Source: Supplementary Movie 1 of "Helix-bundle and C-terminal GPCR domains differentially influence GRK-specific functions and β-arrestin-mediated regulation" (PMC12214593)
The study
The authors compare two G protein-coupled receptors, the β2 adrenergic receptor (b2AR) and the vasopressin receptor V2R, and chimeras with swapped C-terminal tails, in HEK293 cells with or without GRK kinases. They ask which part of a receptor governs its dealings with β-arrestin, its signalling and its trafficking.

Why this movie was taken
It is the representative live recording for the unmodified b2AR in Control cells, which have normal GRK levels. The cells were transfected with b2AR-CFP (blue, the receptor), β-arrestin2-YFP (green) and Rab5-mCherry (red, early endosome marker). Overlapping signals give mixed colours. The agonist isoproterenol (Iso, 1 µM) was added at 0 s. It is a single merged panel from a laser scanning confocal microscope (63x water objective), one image every 30 s; the printed clock runs from -90 to 810 s, so the first frames are before stimulation. Scale bar 10 µm.

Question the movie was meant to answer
Do the distributions of receptor, β-arrestin2 and Rab5, and their overlap, change after the agonist is added, and if so when and where?

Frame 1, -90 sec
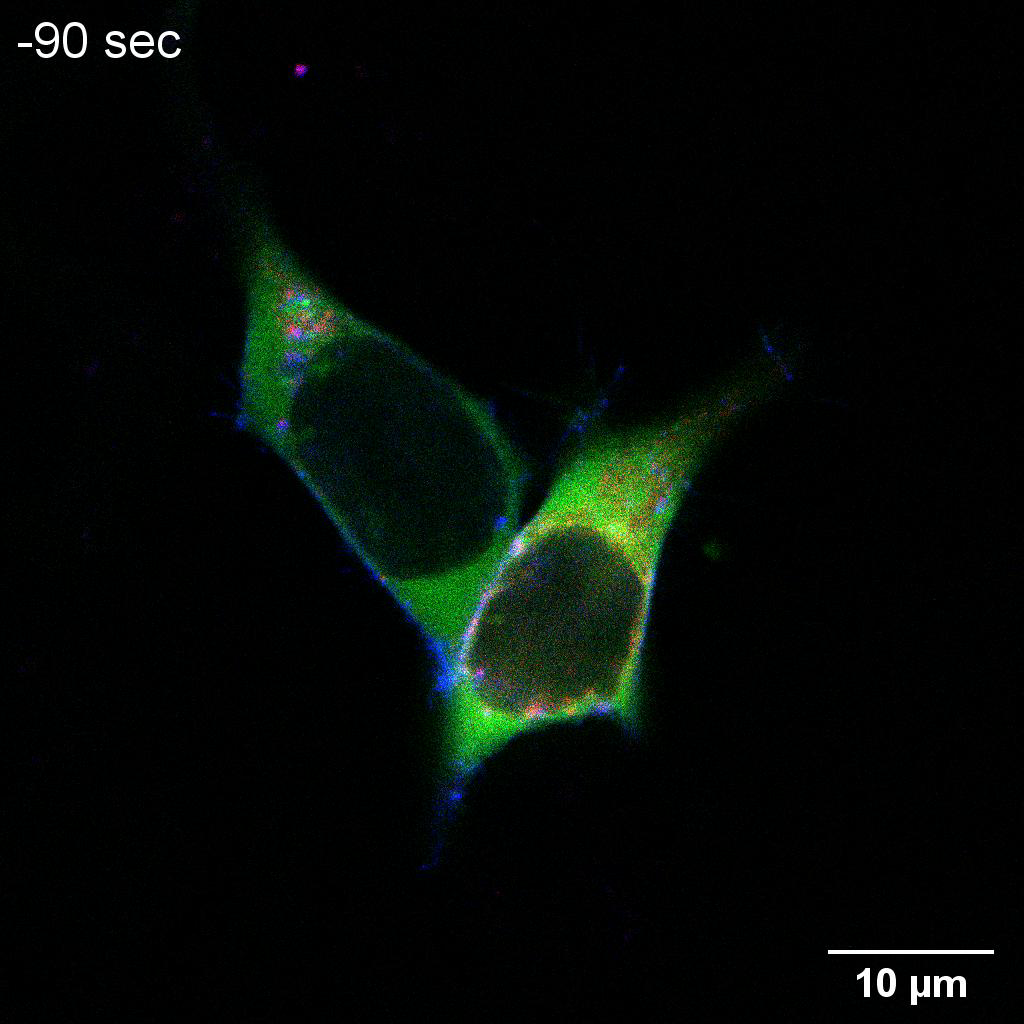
Two HEK293 cells are at rest, with their receptor and its regulator mostly in separate compartments. The b2AR normally sits in the plasma membrane and couples to Gs when an agonist binds. From other work, GRKs then phosphorylate the active receptor, β-arrestin2 moves from the cytosol to bind it, and the complex gathers in clathrin-coated pits. The receptor is internalised into Rab5-positive early endosomes, while β-arrestin2 typically leaves b2AR near the membrane because this receptor's tail holds it only weakly. Isoproterenol will test how far each step goes here, at normal GRK levels.

Before agonist, b2AR outlines the cell edges and thin filopodia-like protrusions, as expected of a surface receptor. β-arrestin2 fills the cytoplasm and is largely kept out of both nuclei, consistent with its known nuclear export; it shows no clear recruitment to the membrane. It is not quite even, though: in the first cell one sharp β-arrestin2 spot sits in a brighter patch beside the nucleus. Tagged β-arrestin2 is known to mark the centrosome as one or two bright spots near the nucleus (PMC2579577), so this is probably the centrosome, around which endosomes tend to gather. Rab5 puncta cluster there, and surround the nucleus in the second cell, which also has more diffuse Rab5. Some puncta already contain both b2AR and Rab5, probably from constitutive endocytosis or overexpression, so later endosomal receptor must be judged against this baseline.

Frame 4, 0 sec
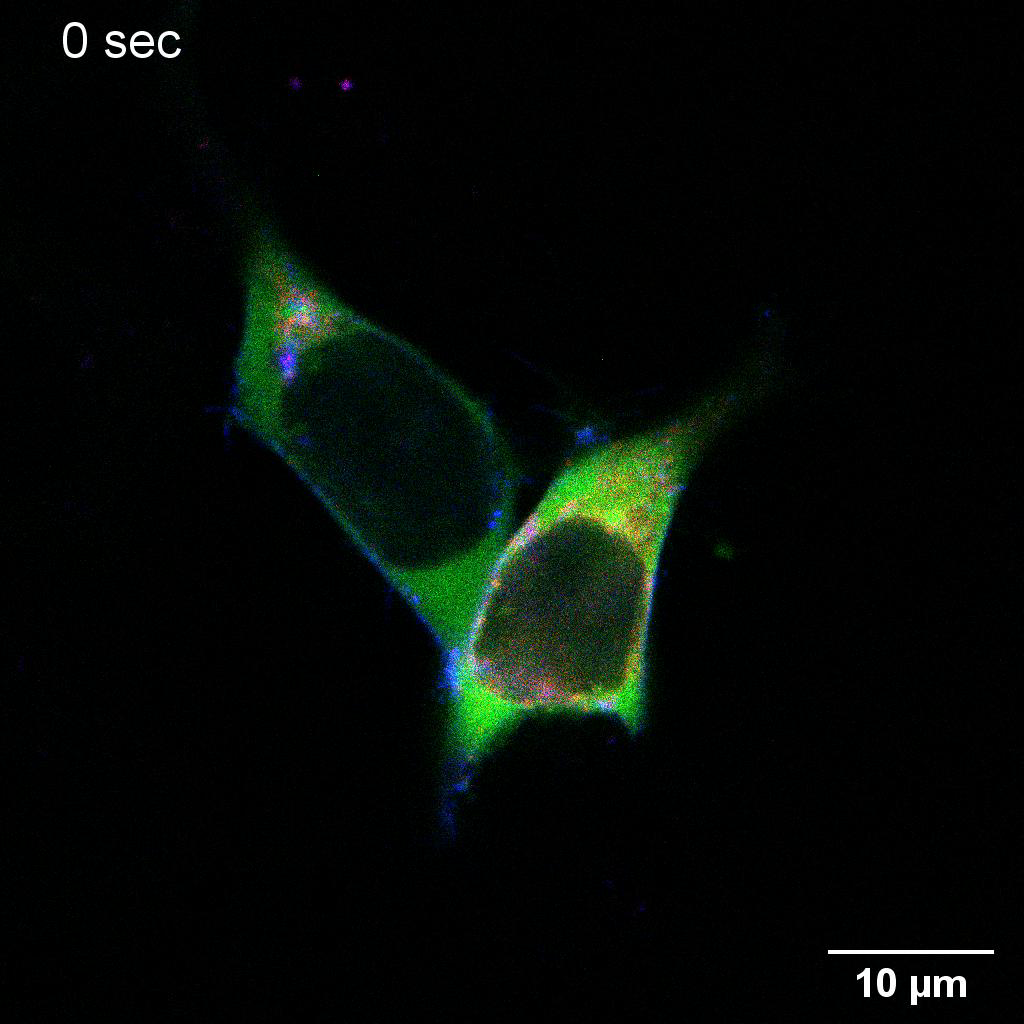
The system stays at rest up to the moment of agonist addition: β-arrestin2 remains mostly cytosolic and shows no enrichment along the b2AR-lined membrane. Its one sharp spot, probably the centrosome, holds its place beside the first cell's nucleus in all four resting frames. At 0 s isoproterenol has at most just arrived, so this frame still serves as baseline. The steadiness of β-arrestin2 over 90 s suggests that too few receptors are active and phosphorylated to recruit it visibly.

The membranes are not static, though. Receptor-bearing endosomes beside the nucleus of the first cell regroup within about 30 s into a tighter cluster that then persists, probably through motor-driven transport and possibly fusion. This cluster lies against a rounded space that excludes β-arrestin2, the sign of a large fluid-filled compartment already present at rest. The b2AR-coated protrusions between the cells rearrange as well. In the second cell, hazy b2AR and Rab5 signal spreads over the lower nucleus, and β-arrestin2 signal over the nucleus rises slightly too; cytoplasm above or below it coming into the focal plane explains this better than nuclear entry. Such movement needs no agonist, so a real response must exceed it.

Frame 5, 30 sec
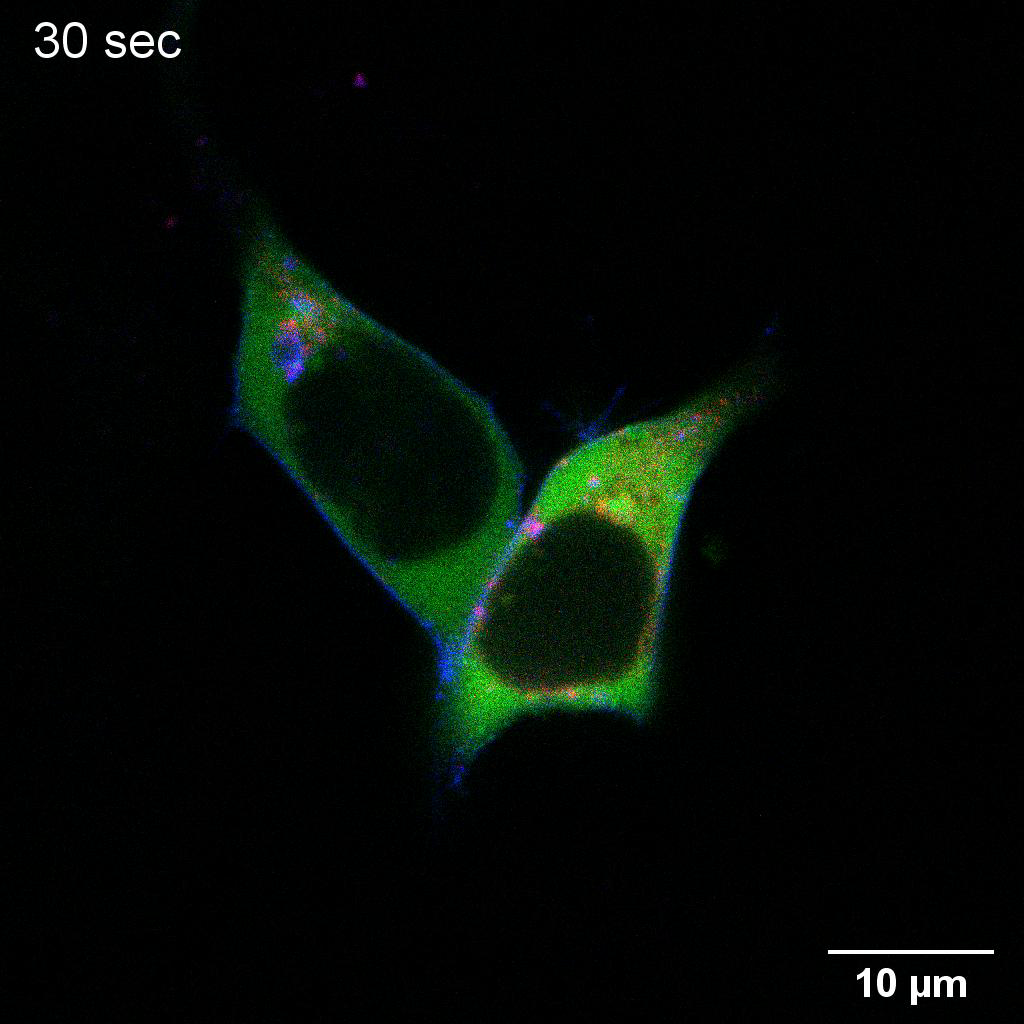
Thirty seconds into isoproterenol, β-arrestin2 has not visibly answered at the membrane: it stays cytosolic in both cells, with no continuous rim or convincing set of puncta along the b2AR-lined edge. In other work, b2AR activates Gs and raises cAMP within seconds, so signalling has probably begun, but none of these markers reports it. The visible lag probably reflects the time needed for agonist to mix in and for GRKs at normal levels to phosphorylate enough receptors to hold arrestin.

b2AR now traces a crisper, thinner cell edge, and several b2AR/Rab5 endosomes stand out beside the second cell's nucleus. The haze over that nucleus drops for all three markers at once, and the first cell's sharp β-arrestin2 spot drops out of view, leaving only its broader patch. The imaged plane has therefore shifted, and these are not responses to agonist. The first cell's perinuclear b2AR now shows as a ring around the space that already excluded β-arrestin2 at rest, so this is a pre-existing large endosome or vacuole seen in better section, not evidence of new internalisation.

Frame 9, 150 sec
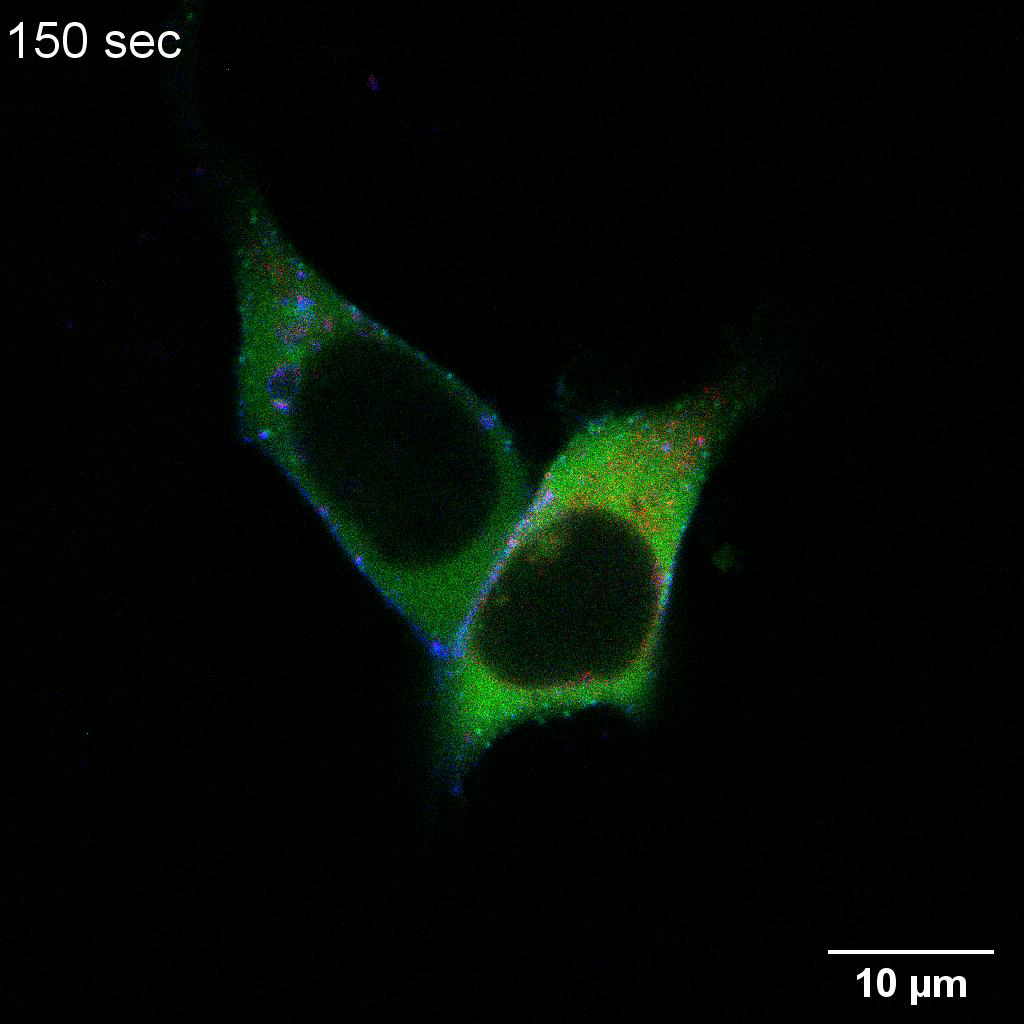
Β-arrestin2 is now moving to agonist-activated b2AR at the plasma membrane. Its first faint puncta appear along the cell edges at about 60–90 s, and by 120–150 s they dot much of the free surface of both cells. Many also contain b2AR, whose outline has broken from a fairly even line into beads, most clearly in the first cell. Most of these puncta lack obvious Rab5, so they are probably clathrin-coated pits where GRK-phosphorylated receptor and arrestin collect before internalisation, although clathrin itself is unlabelled. Their appearance in both cells, at many sites and over successive frames, exceeds the resting membrane movement.

Most β-arrestin2 remains cytosolic, perhaps because it is overexpressed relative to available receptor sites or binds b2AR only briefly. The first cell's ring-like b2AR compartment carries a small β-arrestin2 patch at one side of its rim, but a similar patch was there at rest, so it is not a clear response. The thin b2AR-coated protrusions above the second cell are losing receptor, while a broader, faint sheet of β-arrestin2-containing cytoplasm appears in the same place. Rab5 endosomes shift without an obvious receptor gain. Recruitment and clustering are therefore visible, but delivery of newly internalised b2AR to early endosomes is not yet established.

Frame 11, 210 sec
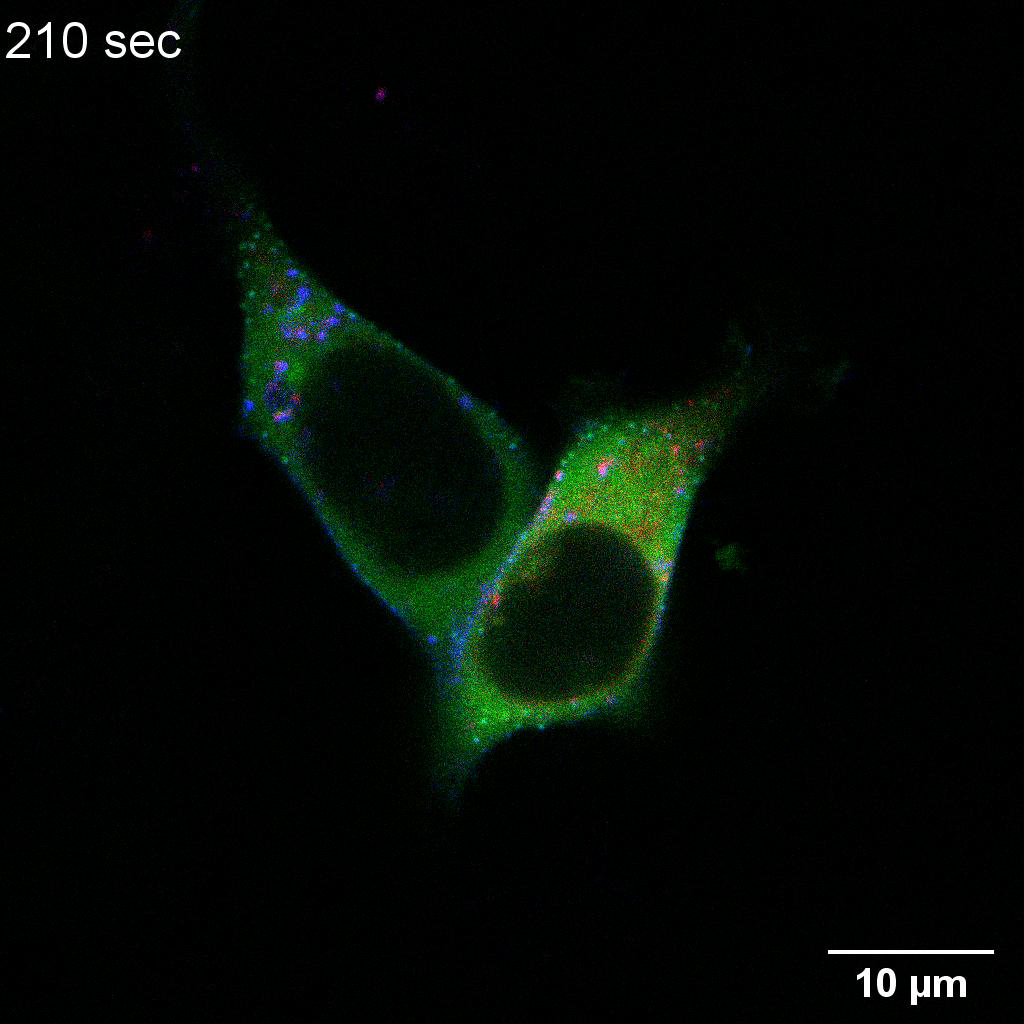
Β-arrestin2 recruitment is at a high level at the plasma membrane, no longer climbing steeply, and the first gain of b2AR in early endosomes appears. Small puncta containing both proteins stud the first cell's tapered end and the second cell's upper margin, about as many as at 150 s. They stay about the same size and near the surface, as expected if arrestin engages receptor in clathrin-coated pits but does not travel far with it. Those that seem to lie inside the tapered end may be on membrane seen face-on.

Deeper in, b2AR compartments beside the first cell's nucleus stand out more strongly, several with Rab5, including patches on the ring-like one. By 210 s the second cell also shows a bright b2AR/Rab5 cluster in the cytoplasm, absent from this plane 30 s earlier, and receptor enrichment at Rab5 puncta rises above its earlier, flat level. Most of these compartments do not concentrate β-arrestin2, which would fit its release before or soon after internalisation; the small arrestin patch on the ring's rim remains the exception. Older endosomes moving into focus or fusing could look the same, so a sustained increase is needed to establish delivery.

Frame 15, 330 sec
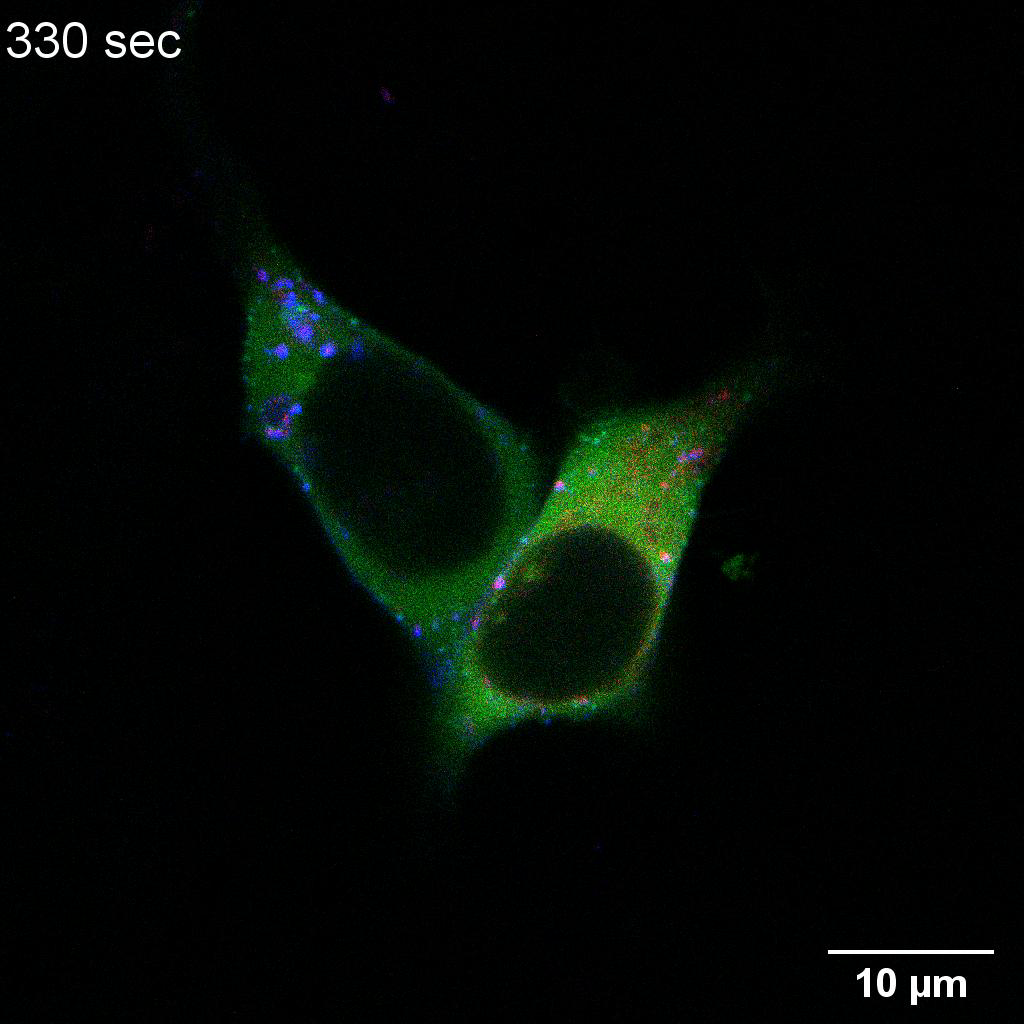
The balance is now moving from the surface to endosomes: b2AR accumulates inside the cells while its β-arrestin2-bearing clusters at the membrane thin out. Edge b2AR has fallen to about half its 30 s level. In the first cell, receptor beside the nucleus gathers into larger, rounder, brighter bodies, several with Rab5; its total there has risen about 1.4-fold since 150 s while Rab5 in the same region stays nearly level, which argues against a mere focus change. In the second cell, b2AR/Rab5 bodies appear in the upper cytoplasm by 240–270 s, as well as along the contact with its neighbour and beside the nucleus. This sustained gain supports delivery to early endosomes, although fusion of older ones probably contributes.

β-arrestin2 mostly does not follow. Double-positive edge puncta drop by nearly half at 240 s, and receptor-rich endosomes show no matching enrichment, apart from a small patch on the ring-like compartment's rim until about 300 s. The sharp spot in the first cell's cluster, seen at rest, is back in view and lies between receptor bodies, as expected of a centrosome. The protrusions above the second cell have almost no b2AR left, yet rounded sheets marked by β-arrestin2 are still there, so they lost receptor and changed shape rather than simply leaving focus.

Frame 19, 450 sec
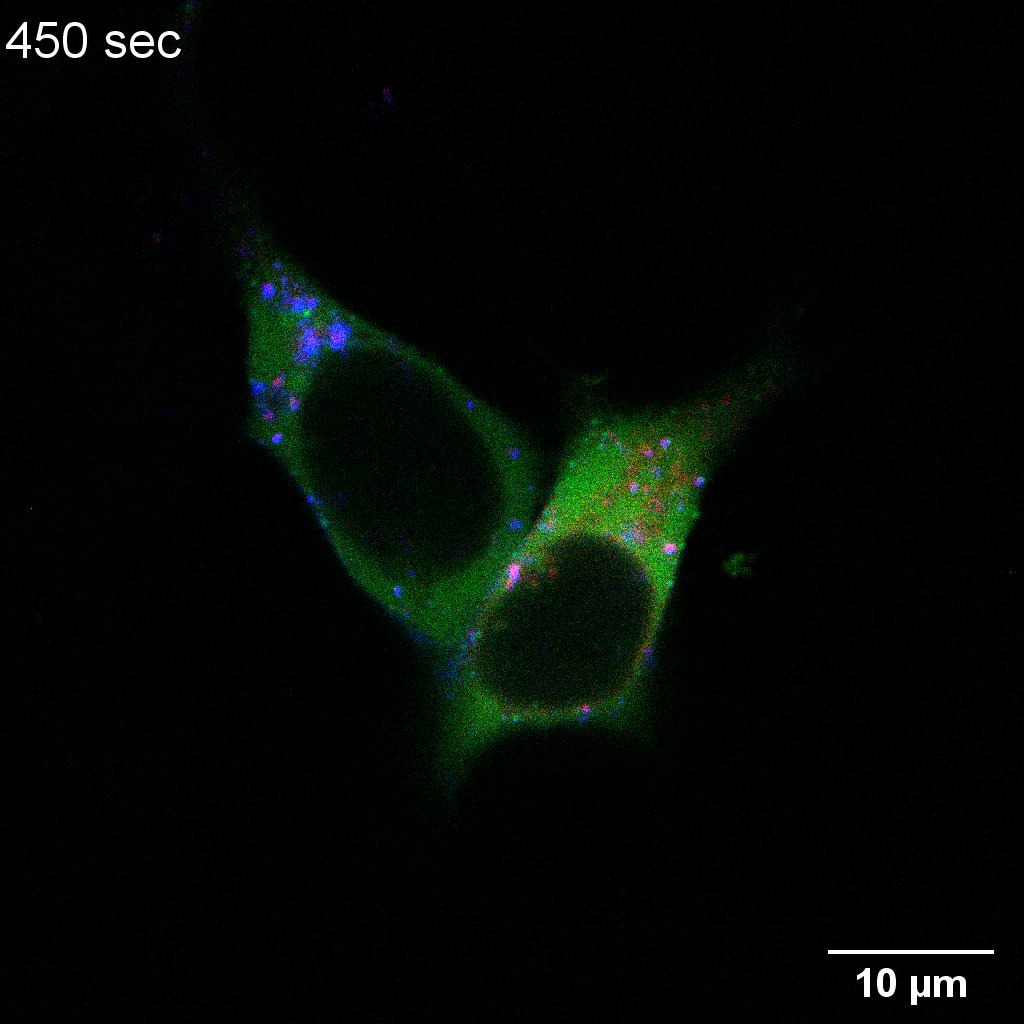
The endosomal phase is consolidating: both cells now hold much of their visible b2AR in internal compartments. The receptor line at the contact between the cells, brighter than the free edges at first, has faded to roughly half its early strength, so internalisation draws on that membrane too. The second cell's upper cytoplasm keeps the scattered b2AR/Rab5 puncta it had gained earlier, without a clear rise in number. An endosome beside the cell contact becomes larger and elongated by 450 s, probably by fusion or close docking of neighbours. In the first cell, receptor bodies beside the nucleus shift and regroup into bulky, irregular clusters with patchy Rab5, as expected where early endosomes exchange cargo and remodel.

β-arrestin2 still shows no matching build-up on these compartments. The sharp β-arrestin2 spot persists in the first cell's cluster with receptor bodies around it rather than on it, which fits endosomes gathering at the centrosome. Arrestin-bearing puncta along the edges are sparse, suggesting that recruitment continues at a lower level. Discrete b2AR spots flank the first cell's nucleus without clear arrestin or Rab5; they may be vesicles before Rab5 acquisition or recycling carriers.

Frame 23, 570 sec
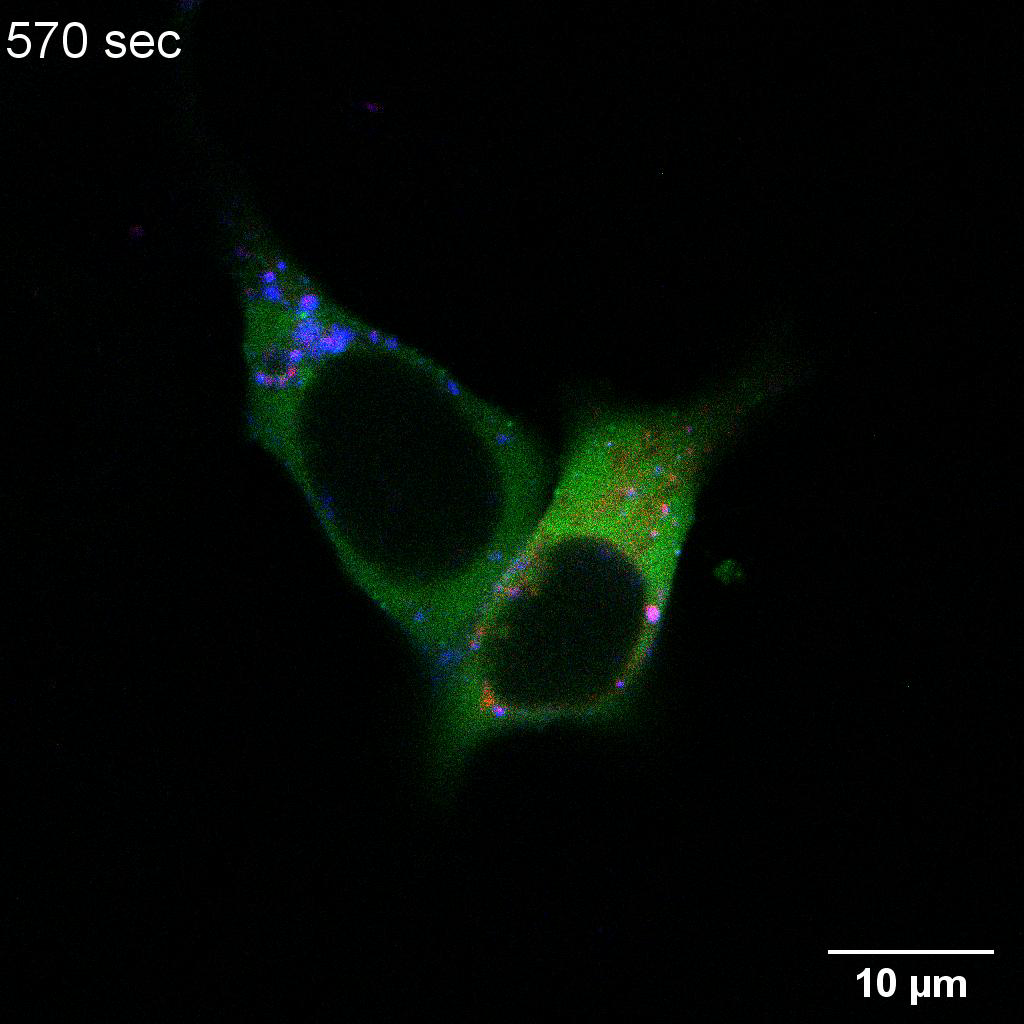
The redistribution of b2AR has largely levelled off, and the internalised receptor now sits in a dynamic endosome network. In the second cell, b2AR/Rab5 puncta in the upper cytoplasm line up as a short chain at 510 s, appear as one bright body at 540 s, and are only scattered small puncta by 570 s. The enlarged endosome at the cell contact shrinks and fades, while another bright one appears on the nucleus's opposite side. Docking, fusion, fission and transport probably all contribute, but 30 s sampling and movement through the focal plane prevent tracking individual endosomes.

The first cell keeps its receptor-rich cluster, whose b2AR signal has risen about 1.8-fold since 150 s while Rab5 there has barely changed, and b2AR/Rab5 endosomes form a clearer arc around the ring-like compartment. The presumed centrosomal β-arrestin2 spot stays within this cluster throughout, usually between receptor bodies rather than coating them, so endosomes appear to crowd around it without loading arrestin. β-arrestin2 otherwise remains cytosolic with sparse edge puncta, so sustained receptor accumulation still occurs without general arrestin co-accumulation.

